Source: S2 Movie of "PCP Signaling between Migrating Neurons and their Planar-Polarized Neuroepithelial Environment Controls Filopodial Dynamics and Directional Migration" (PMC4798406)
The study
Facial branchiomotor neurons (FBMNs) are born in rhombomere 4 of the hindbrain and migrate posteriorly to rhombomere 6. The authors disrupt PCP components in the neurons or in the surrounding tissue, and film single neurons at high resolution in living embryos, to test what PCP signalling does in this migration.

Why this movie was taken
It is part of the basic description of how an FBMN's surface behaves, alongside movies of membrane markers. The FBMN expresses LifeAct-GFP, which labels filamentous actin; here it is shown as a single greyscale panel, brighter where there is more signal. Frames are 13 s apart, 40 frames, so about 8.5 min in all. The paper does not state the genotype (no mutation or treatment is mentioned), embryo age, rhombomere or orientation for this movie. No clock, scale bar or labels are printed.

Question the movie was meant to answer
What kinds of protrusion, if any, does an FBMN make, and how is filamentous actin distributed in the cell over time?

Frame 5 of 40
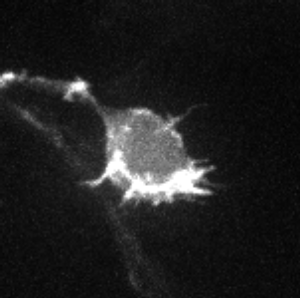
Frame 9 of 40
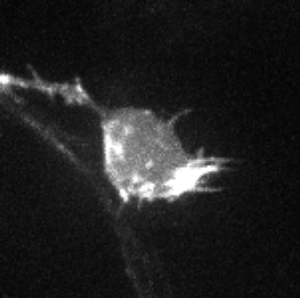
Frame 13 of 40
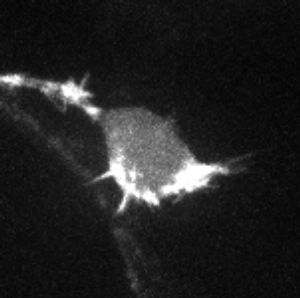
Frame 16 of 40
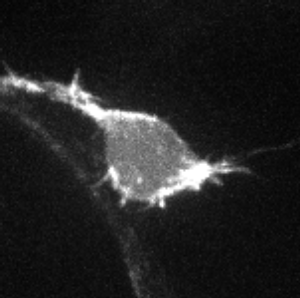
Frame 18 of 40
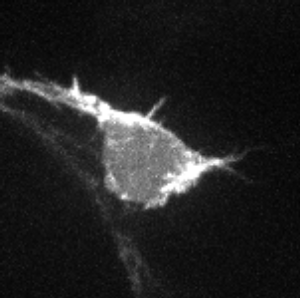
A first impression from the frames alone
Dominant actin domain appears to travel once around the soma, as in a circulating cortical wave. Read as a sequence, the newest actin domain shifts in one rotational sense. It climbs the flank (5-11), reaches the junction and nearby process (11-15), lines the cortex beside the process (16-19), moves as a wedge and then a cable toward the corner (21-26), opens along the corner side (27-33), and ends in the meshwork facing away from the process (34-40). The notes treat these as separate local events. Circulating actin waves and 'circus movements' of protrusions are known in other cells, including fish blastomeres. A circulating excitable cortex would be a different picture from a fixed leading edge, and PCP could act by pinning or biasing it. Against this, the corner is active almost throughout, flank actin moves back down in 11-13, and the flank fires again out of sequence in 26-32. The circulation is therefore an inference from one cell.

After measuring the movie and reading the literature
Actin shifts around neuron but does not circle
In the one living zebrafish motor neuron filmed, bright actin patches come and go at the cell edge and one seems to slide from the axon side to the opposite corner, but overall they swing back and forth with no net turn around the cell, and even that single slide could be neighbouring patches lighting up in turn.

One facial branchiomotor neuron labelled for filamentous actin was filmed for about 8.5 min. The first reader saw the brightest actin domain travel once round the soma. This is one cell and less than two supposed periods, and no other movie in the paper shows actin, so repetition cannot be tested. Nor can the mechanism: nothing here separates assembly from flow.

The circuit is not there. The direction of cortical actin swings 217 degrees one way and 213 the other, a net turn of 0.01. Including the meshwork facing the viewer gives -0.01, and counting only newly gained actin gives 0.08. A near-complete turn (-0.94) appears after subtracting each angle's average, but shuffled independent patches do as much (p 0.48), and it disappears with a fixed centre. A simulated rotating patch of moderate strength is recovered; a weak one is missed, so weak circulation is not excluded. The flank domain also retreats in frames 10-17 and re-lights at frames 26-34 out of order, while the corner stays active nearly throughout.

Some of the reader's steps are visible. The flank domain climbs in frames 3-8, the neck brightens in frames 12-18, and the bright region of the upper face shifts from the junction side to the far corner in frames 15-28, from 137 to 19 degrees. This last event, seen once, is strongly ordered in the window I chose (0 of 5,000 permutations). The result weakens under stricter tests. A scan allowing for that choice gives p 0.08-0.105 against time-shifted blocks, though 0.0075 against permuted sectors. One moving patch is the more economical fit, yet three stationary patches explain more variance (0.76 v 0.60). The cortex under a stationary filopodium stays lit while the patch centre passes it. Motion in the opposite sense scores nearly as high. A lateral wave and neighbours lighting in turn cannot be told apart. Rolling of the cell is unlikely, since that one filopodium keeps its place.

The best reading, for this cell, is transient actin domains at preferred sites with some local spread. Four movies with membrane-type labels show no rotation, but segmentation was poor.

The paper cites this movie for filopodia; the figures viewed, Figs 5-7 and S6-S9, concern filopodia, a model and donor controls, not cortical actin. The nearest paper opened describes somatic actin waves entering neurites in mouse neurons. What remains new is small: similar transient domains, and perhaps one lateral sweep, in one of these neurons in vivo. Fast volumetric movies of several cells would decide it.

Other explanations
1. Single circulating wave (first reader): about 5%. For: CW excess, -0.94 turn after mean subtraction. Against: not beyond shuffled data (p 0.48), zero raw turn, flank out of order. Less than one period or so filmed; a weak patch would be missed.
2. A true lateral wave over the upper face only (1 event): about 30%, a sub-case of the best explanation. For: rho -0.96, BIC. Against: scan p 0.08-0.105, stepwise turn-on, three stationary patches explain more variance (0.76 v 0.60), cortex under the filopodium lit throughout.
3. Actin leaving the axon side down both flanks to the corner: about 8%. Left leg not significant (p 0.07-0.20), legs not simultaneous, seen once.
4. Soma rolling or focal drift: about 7%. Against: steady area and a filopodium that stays put; but the z-range is not stated and only one filopodium was followed.
5. LifeAct level altering actin: not testable; may act alongside any of these.

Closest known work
Nearest opened: PMC13538037 (passages). LifeAct in unpolarized mouse cortical neurons in slices and culture: ARP2/3-dependent actin waves form repeatedly at the perisomatic region and enter one neurite. Same: transient somatic actin domains with neurite involvement. Differs: species, unpolarized cells, soma-to-neurite direction; no sweep round the soma in the passages read. Left as new: only that similar transient domains, possibly one lateral sweep, occur in 1 FBMN in vivo.
PMC5372798 (opened, passages): hippocampal actin waves from soma to neurite tip, in culture.
PMC2857861 (opened, passages): FBMNs move in an 'amoeboid manner without a prominent leading process'; membrane label, no actin.
PMC2818709 (opened, passages): F-actin in zebrafish Rohon-Beard neurons; growth cones, no soma waves in the passages.
PMC9206115, PMC5762918 and PMC3206032: abstracts only, not opened; travelling cortical or ventral actin waves in other cells.
Searches for circus movements and circling actin gave no neuronal case; the recalled fish-blastomere precedent was not checked.

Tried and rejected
Mean-subtracted loop (-0.94 turn): not beyond shuffles, gone with a fixed centre. Two-sided divergence from the junction: left leg not significant. My earlier claim that the upper sweep is firmly a wave: weakened by the window scan (p 0.08-0.105), the stationary-patch fits and the lit filopodium base. Bleaching, splicing and saturation: rejected. Other-movie rotation: none, weak test.

